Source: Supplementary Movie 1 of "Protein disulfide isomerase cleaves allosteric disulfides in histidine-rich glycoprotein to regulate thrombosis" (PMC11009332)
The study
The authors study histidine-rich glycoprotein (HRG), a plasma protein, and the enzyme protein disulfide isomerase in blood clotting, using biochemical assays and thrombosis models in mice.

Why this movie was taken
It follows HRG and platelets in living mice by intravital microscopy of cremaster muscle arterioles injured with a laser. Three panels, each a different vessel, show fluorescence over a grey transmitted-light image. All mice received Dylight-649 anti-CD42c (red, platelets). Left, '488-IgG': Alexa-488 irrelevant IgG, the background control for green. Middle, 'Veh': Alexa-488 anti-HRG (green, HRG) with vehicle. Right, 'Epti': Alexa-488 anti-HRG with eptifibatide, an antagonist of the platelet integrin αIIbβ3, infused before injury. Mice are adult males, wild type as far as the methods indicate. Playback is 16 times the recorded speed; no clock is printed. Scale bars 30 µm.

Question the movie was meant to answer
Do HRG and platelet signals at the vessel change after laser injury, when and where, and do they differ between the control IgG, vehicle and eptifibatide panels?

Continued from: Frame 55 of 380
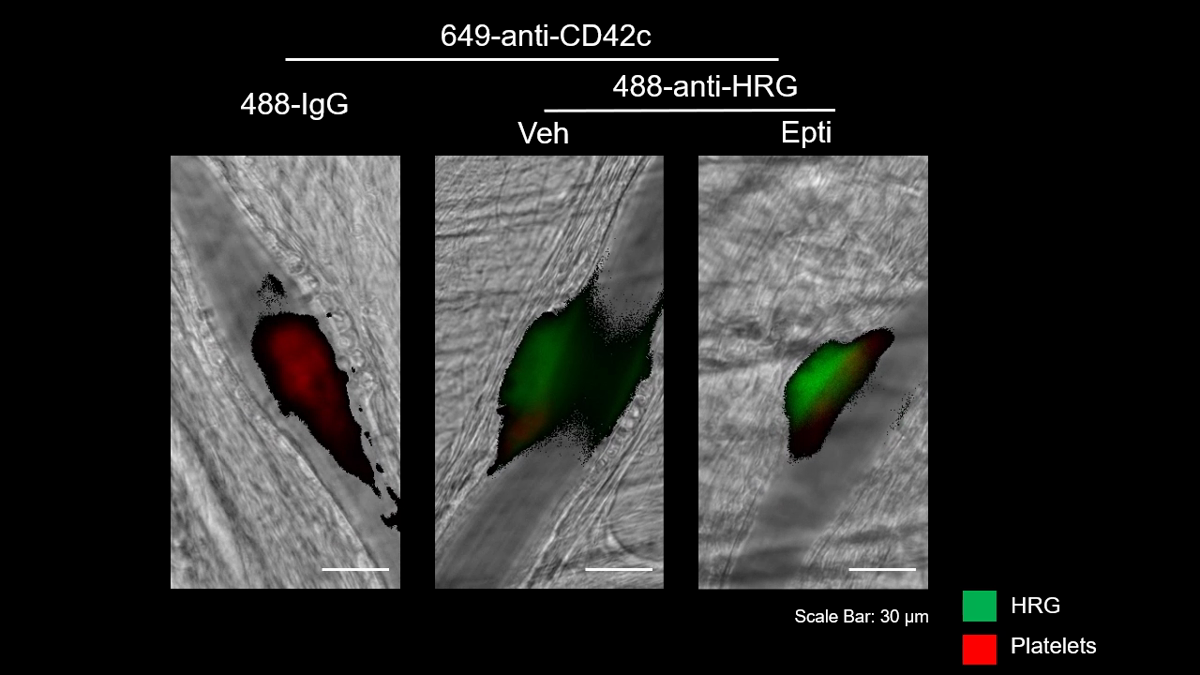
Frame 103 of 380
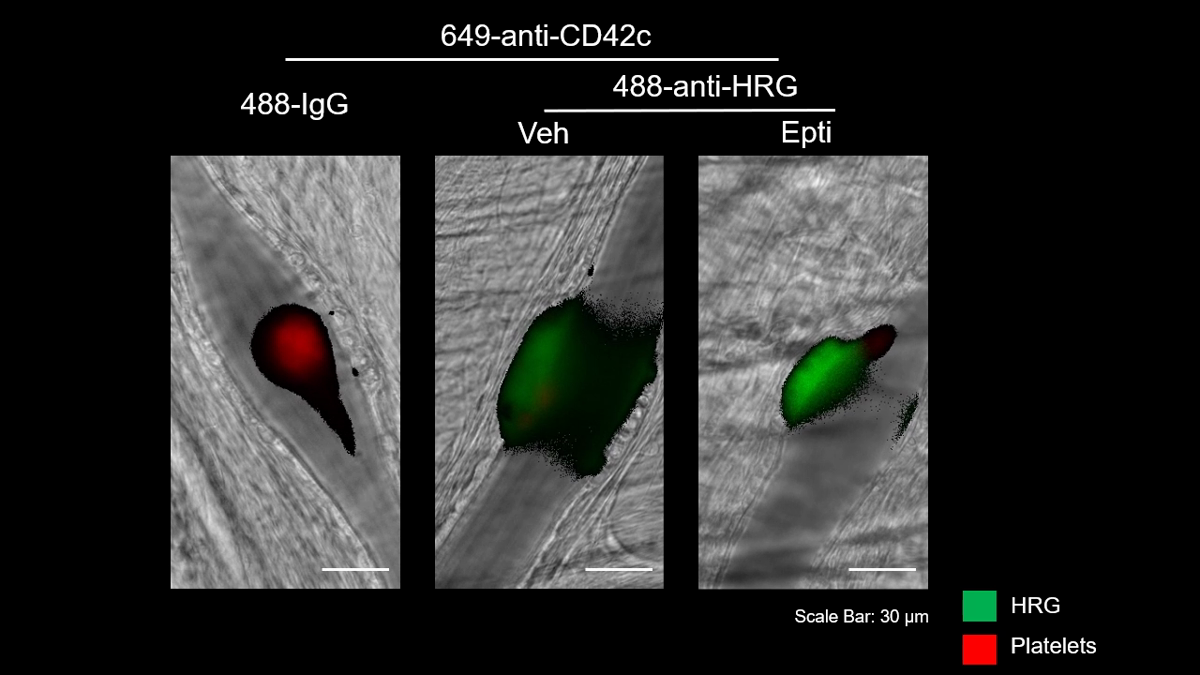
The platelet thrombus in the IgG vessel is consolidating, while platelets in the other two vessels remain transient and HRG persists. In the IgG vessel, dim platelet extensions and wall-side fragments are shed, so total CD42c signal falls by almost half until about frame 87. It then partly recovers as a bright, rounded core with one tail. Packing through αIIbβ3 and platelet contraction probably contribute, along with new recruitment in the later part. This denser thrombus still traps no visible IgG, strengthening the case that anti-HRG signal is specific.

In the vehicle vessel, the platelet focus beside HRG thins and disappears. A weak new focus later appears within the lumenal part of the HRG deposit. HRG itself rises by about a quarter through this platelet-poor interval, so it builds up without a local aggregate.

In the eptifibatide vessel, platelets lining HRG's lumenal face are lost early. At the end from which the first aggregate broke away, platelet tails repeatedly form and fragment along the wall, so that end is probably downstream. At the opposite, probably upstream, end a platelet cone persists and shrinks to a knob. HRG dips slightly, then brightens and refills the end it had vacated, so its accumulation does not track local platelet mass. Sparse platelets in the vehicle vessel, however, prevent attributing platelet loss to eptifibatide alone.

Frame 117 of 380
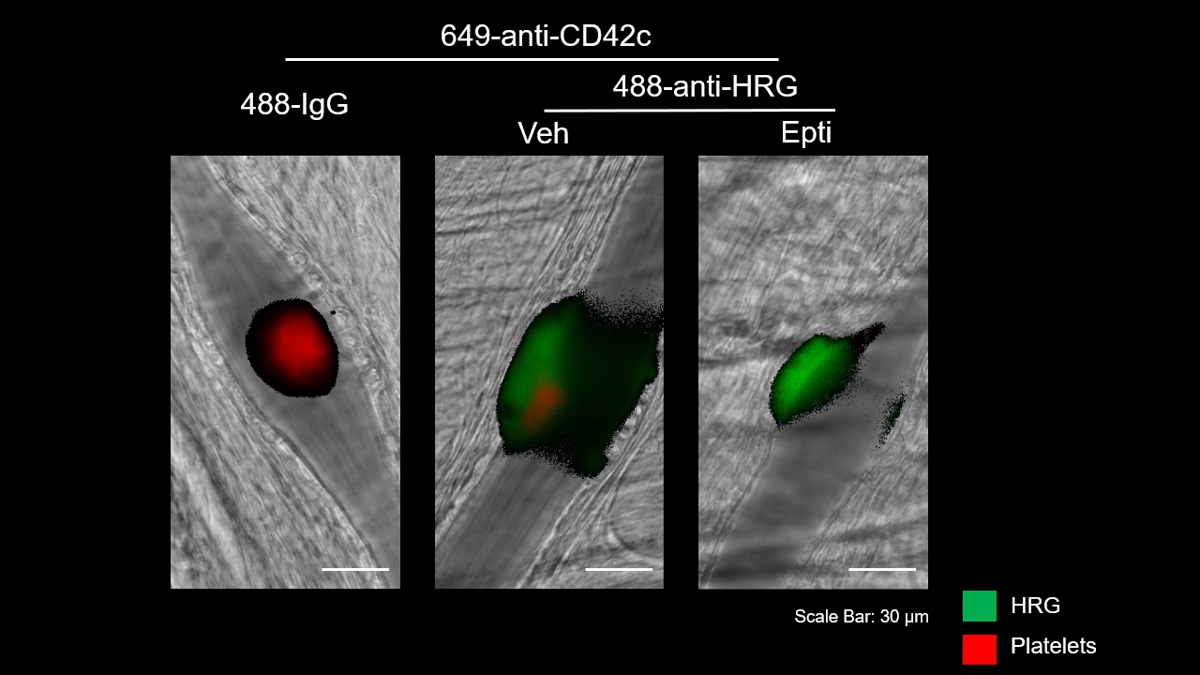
Platelet retention is starting to diverge between the vessels. In the vehicle vessel, the weak platelet focus inside the lumenal part of the HRG deposit brightens about fourfold and widens without shedding a visible tail. Platelets are therefore accumulating where HRG was already present, probably now held by αIIbβ3-fibrinogen links, though earlier foci here were lost too. HRG also rises by about 20%, including on wall away from the platelet focus.

In the eptifibatide vessel, the platelet knob at HRG's probably upstream end thins to a tapered strand and fades almost to threshold, while the neighbouring HRG stays bright. This again separates HRG retention from platelet mass, and the contrast with vehicle now fits poor cohesion under αIIbβ3 blockade, although one vessel each cannot prove it.

In the IgG vessel, the platelet tail stretches, necks into beads and is then abruptly lost, leaving a compact, rounded core whose CD42c signal nonetheless grows by about half. Flow probably stripped loosely attached platelets while new ones joined a tightly linked core, which resembles the core-and-shell arrangement described in other laser-injury work. IgG trapping remains undetectable.

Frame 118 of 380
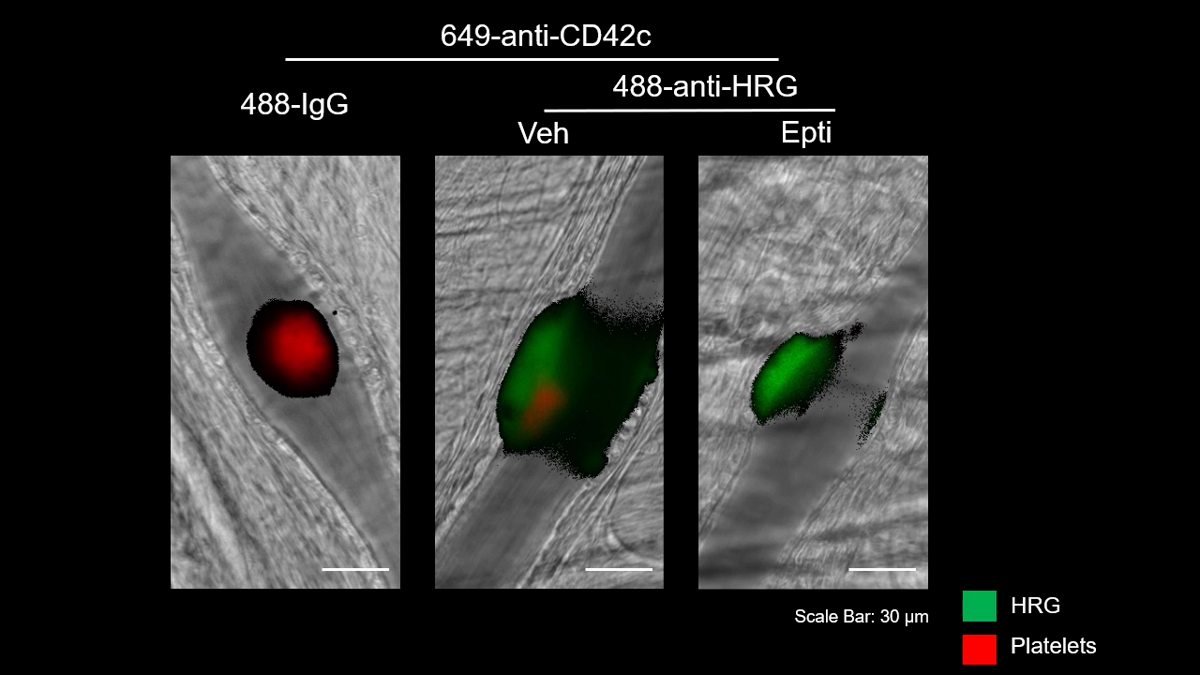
The eptifibatide vessel shifts as a unit by roughly 9 µm, continuing a shift of about 5 µm in the frame before, and carries its deposits with it. The main HRG deposit, the weak HRG patch on the opposite wall and the surrounding muscle all move by about the same distance, so this is muscle or preparation movement, or a stage adjustment, rather than HRG sliding along the endothelium. HRG keeps its shape and brightness relative to the wall, which fits firm attachment there.

Once that shift is discounted, the platelet strand beyond HRG is about as long as before, but it thins and dims close to the deposit, leaving a faint near-threshold knob at its tip. This continues the earlier thinning and probably reflects gradual loss of poorly linked platelets, although a slight focus change during the movement could also weaken such a dim signal.

Platelets and HRG in the vehicle vessel, and the compact platelet core in the IgG vessel, do not change appreciably.

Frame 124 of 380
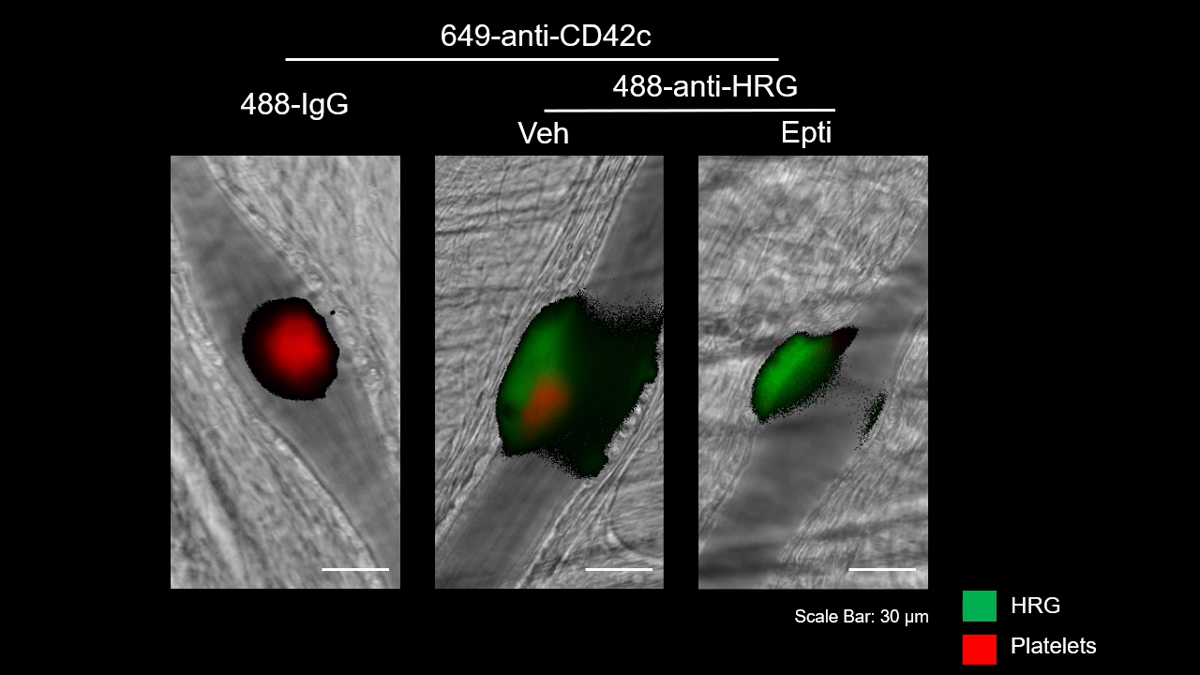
Platelets are re-accumulating in the eptifibatide vessel, at the probably upstream end of the HRG deposit, where the last strand thinned. The strand first breaks into near-threshold specks, then reconnects and thickens into a short cone with detectable CD42c signal. HRG and the surrounding muscle stay steady meanwhile, so new recruitment is more likely than a focus change. The thinning I called gradual loss was therefore one phase of a cycle: platelets probably still adhere through GPIb and other receptors, but without αIIbβ3 links they are lost again. Whether this cone lasts longer is not yet clear.

In the vehicle vessel, the platelet focus within HRG brightens by more than half and widens, so the thrombus is now growing quickly, while HRG rises only slightly.

In the IgG vessel, the compact core brightens by a further fifth or so and its dim margin spreads slightly, with no new tail shed and still no visible IgG. Its brief tissue blur is a loss of focus, and the platelet mass stays in place, so recruitment there is continuing.

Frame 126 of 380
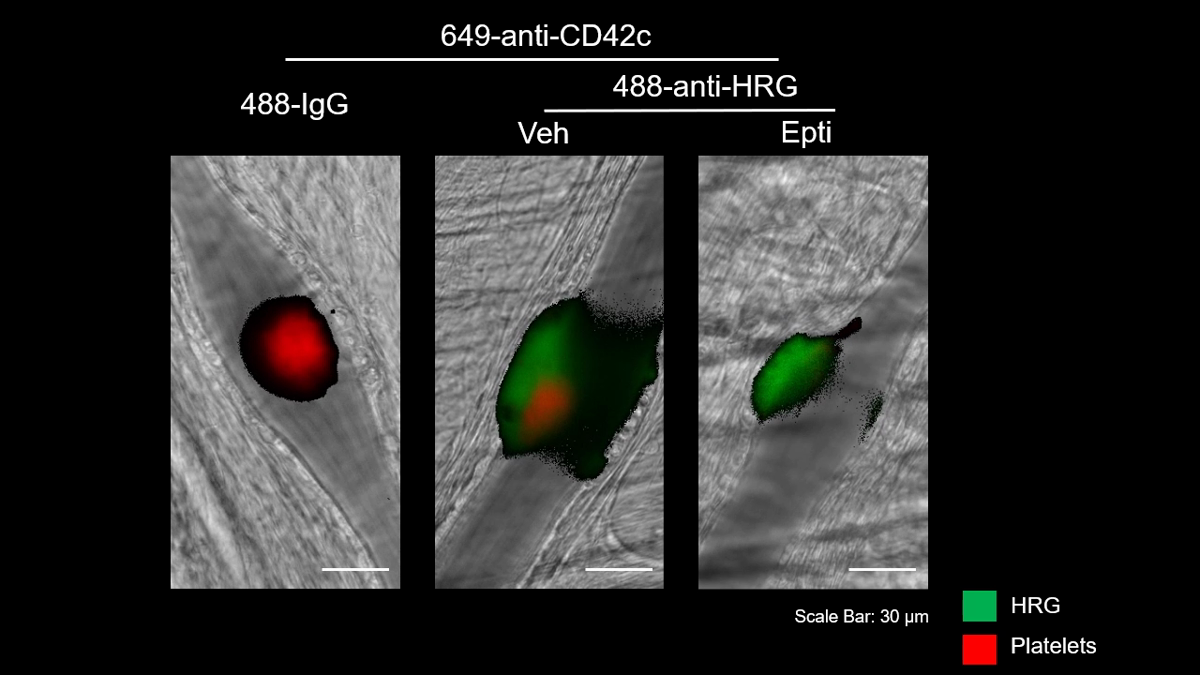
Platelets in the eptifibatide vessel are again failing to consolidate. The cone that had just formed beyond the HRG deposit first lengthens, then necks to a thin strand ending in a dim knob. This answers the question I left open: the cone was short-lived, as expected if platelets adhere but blocked αIIbβ3 cannot link them firmly. Because this end of HRG is probably the upstream one, the neck more likely reflects loss of cells from its middle than a tail drawn out by flow. The vessel and its deposits also jerk by about 6 µm for one frame and return, probably a muscle twitch, and HRG stays with the wall throughout.

As the cone thins, weak CD42c signal appears inside the lumenal edge of the HRG deposit next to it. Some platelets are therefore probably sitting on or beside the HRG-bearing surface, either newly arrived or left from the cone's base, though they could instead lie above or below it. The tiny knob that shows briefly at the deposit's other end is too transient to interpret. HRG itself keeps its brightness through this turnover.

The vehicle focus and the IgG vessel's platelet core both brighten slightly further, and IgG trapping remains undetectable.

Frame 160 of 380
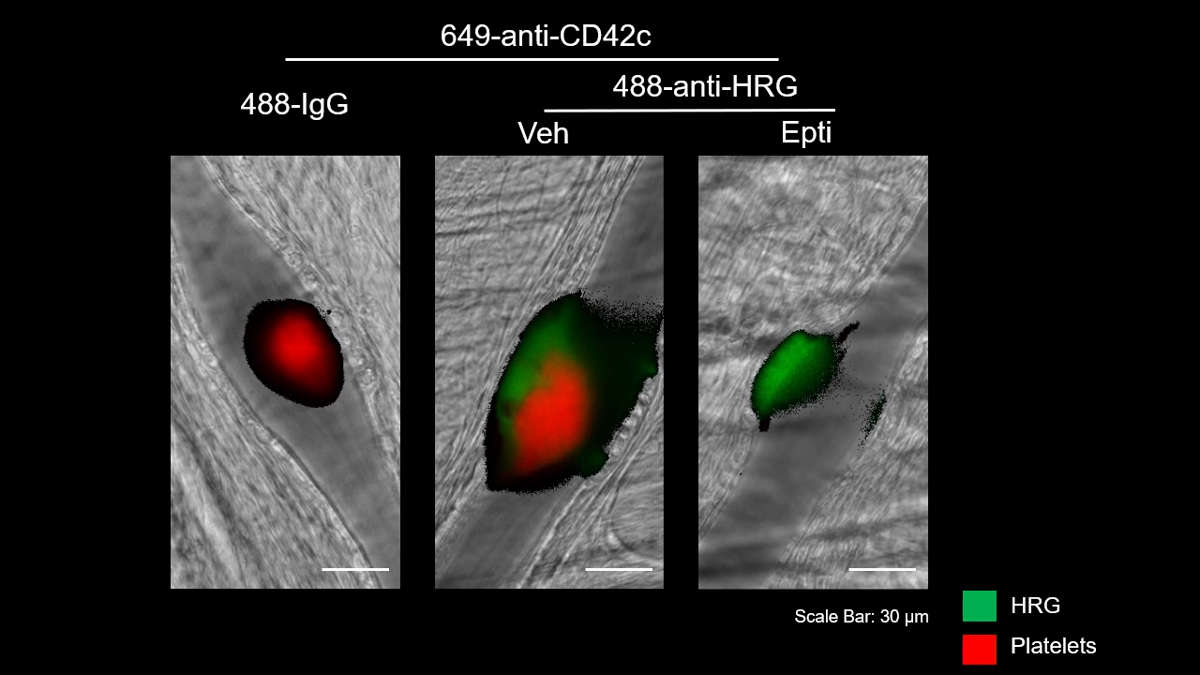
Platelets in the vehicle vessel are now building a real thrombus. The CD42c focus inside the HRG deposit brightens almost fivefold and enlarges in every sampled frame, reaching roughly 35 by 55 µm, and its dim margin advances along the wall past the end of the HRG. Sustained adhesion and αIIbβ3-fibrinogen linkage probably hold these platelets. Only sparse fragments appear beyond the other end of the deposit, and they are soon lost. HRG on the neighbouring wall rises only slightly, so it came first and does not rise in step with platelets. Where platelets move in, HRG signal falls to about half its earlier level, so packed platelets probably displace or screen it rather than bring it in.

Under eptifibatide, the platelet strand thickens into a knob, then thins again, and the weak CD42c signal at HRG's lumenal edge is lost. HRG stays bright. The contrast with vehicle is now clear and strengthens the case for failed platelet cohesion.

The IgG vessel's platelet core grows to its peak at about frame 140, then dims by about a fifth and becomes oval, perhaps through loss of loose platelets or remodelling. It still shows no visible IgG even at its brightest.

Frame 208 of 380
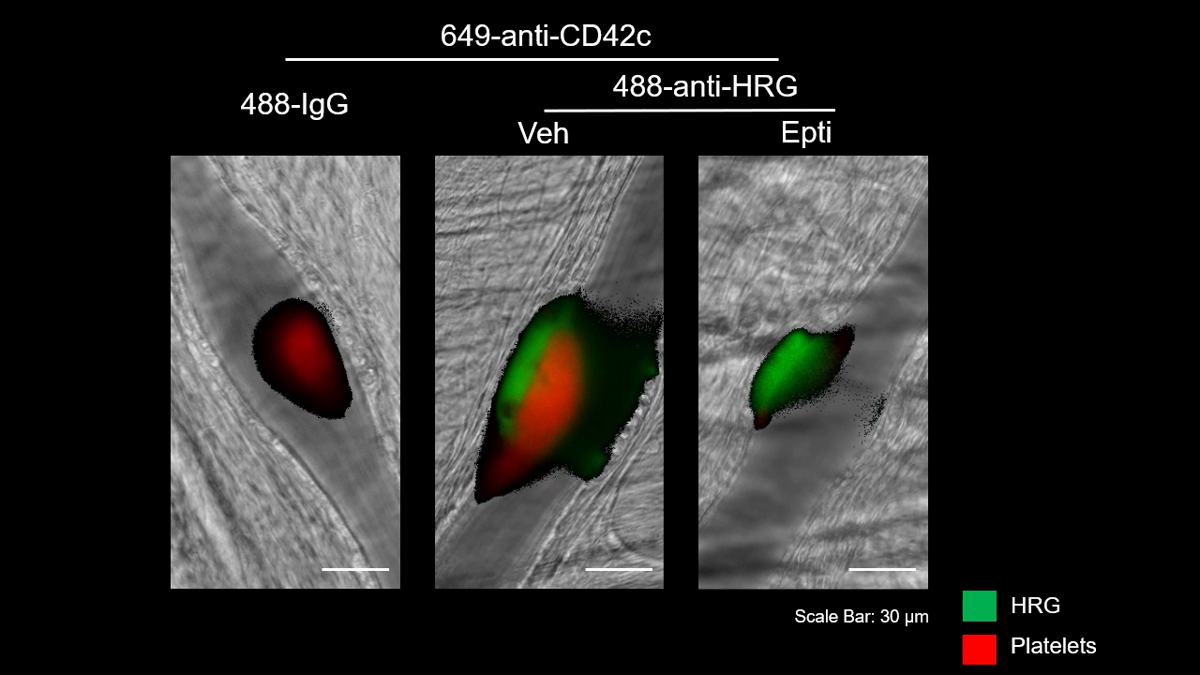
The vehicle thrombus passes its peak and begins to regress. Platelets first keep spreading along the wall beyond HRG and their signal peaks near frame 179. The far end then tapers into a tail, the margin draws back, and the mass narrows and loses about 40% of its signal. Flow is probably stripping loosely held platelets faster than new ones join, while αIIbβ3 links and contraction retain the rest; growth then partial shedding is typical of laser injury. HRG keeps rising through both phases, by about a third on the injured wall and by nearly half on the opposite wall, which carries no platelets. HRG accumulation is therefore running on a slower course than the platelets. HRG also overlaps the remaining platelets, though it could lie within, above or below them.

In the IgG vessel, platelet signal fades steadily and the core is drawn into a teardrop along the vessel. Similar decline there favours shared thrombus remodelling, but bleaching or focus drift could contribute. IgG trapping remains undetectable.

Under eptifibatide, the platelet strand is lost and re-formed repeatedly, and dim CD42c signal spreads for a time along HRG's lumenal face. The interval ends with a thicker cone and a small platelet knob at HRG's opposite end. HRG stays bright, so recruitment continues without a large aggregate forming.

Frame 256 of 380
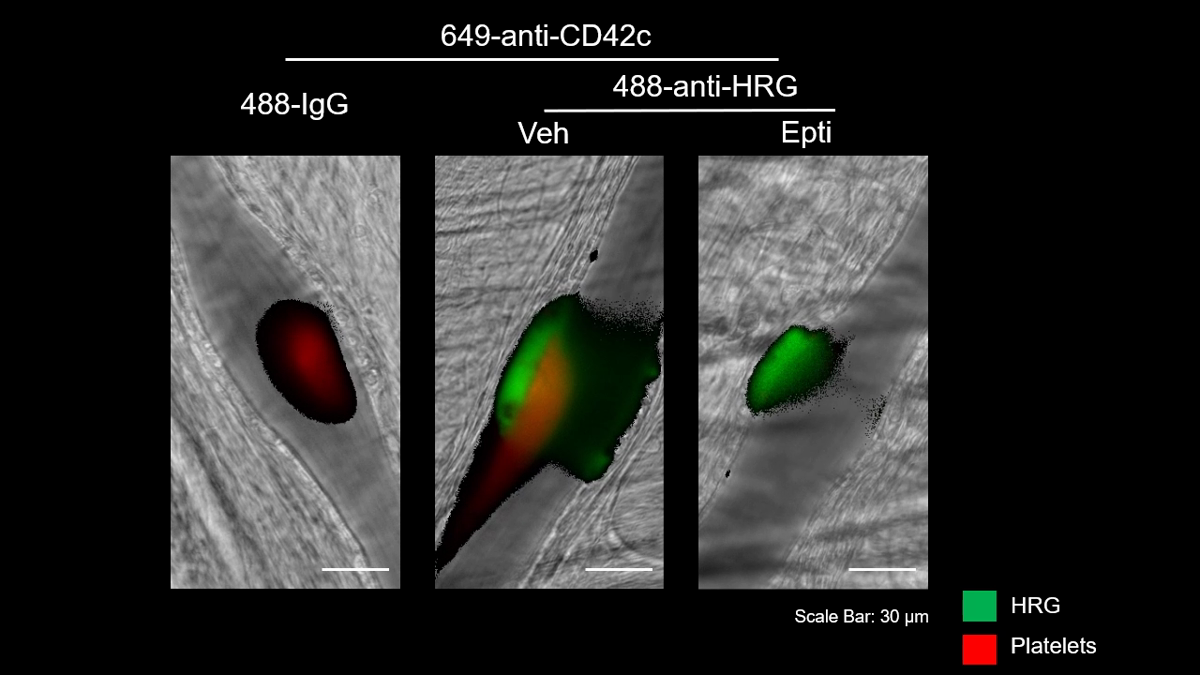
The vehicle thrombus keeps regressing as flow draws its platelets out along the wall, while HRG continues to accumulate. The platelet tail lengthens by at least 35 µm, sheds tiny fragments, then shortens and extends again to the edge of view, while CD42c signal in the body narrows and dims. Loosely linked platelets are probably being stripped from a core held by αIIbβ3. HRG brightens by about a fifth on the injured wall and by a third on the platelet-free opposite wall, so the body's shift toward a mixed HRG-platelet signal reflects HRG arrival as well as platelet loss. New HRG probably binds injured wall or fibrin, though a slow change of focus could add to the rise. The tail carries no detectable HRG, so HRG stays with the injury site rather than with the platelets leaving it.

Under eptifibatide, the cone stretches into a knobbed strand, is lost, re-forms weakly and nearly vanishes; the opposite knob is lost too. HRG barely changes, again persisting with almost no detectable platelets but without the continued rise seen with vehicle.

The IgG vessel's platelet core stays compact, dims slightly and edges a few micrometres along the vessel, still without visible IgG. Bleaching could contribute to dimming in both platelet masses.

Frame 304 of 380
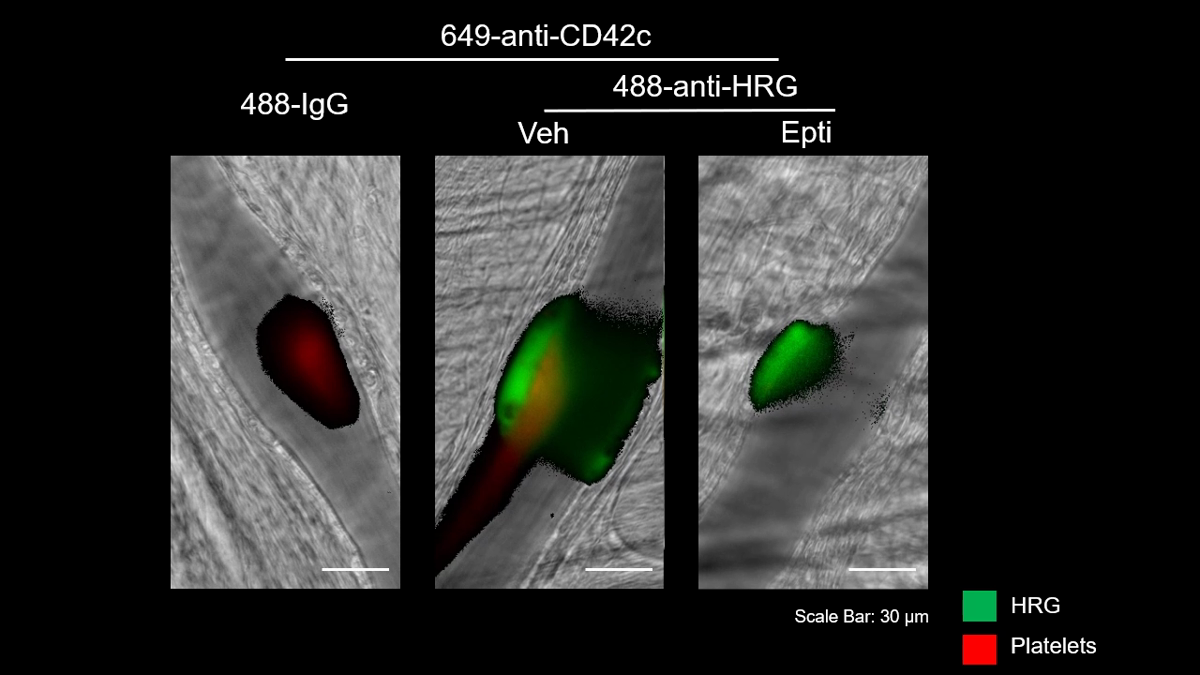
The vehicle thrombus is settling into a slower phase of regression while HRG goes on rising. Its platelet tail stays continuous to the edge of view and becomes more even in width, instead of breaking and re-forming as before. Platelets may be better linked there, or arrivals and losses may nearly balance. CD42c signal in the body still narrows and dims by about a third. HRG keeps its place but brightens on both walls, by about 10% beside the thrombus and by more than a third on the opposite wall, where there are no platelets to lose. The body's mixed signal therefore shifts toward HRG through new HRG as well as platelet loss. The tail still carries no detectable HRG.

Under eptifibatide, only brief platelet specks and small points appear at the ends of the HRG deposit. Recruitment now looks sparse as well as poorly retained, perhaps because the injured surface is becoming less thrombogenic, yet HRG stays at a steady brightness.

The IgG vessel's compact platelet core dims by about 15% with little change of shape, still without visible IgG.

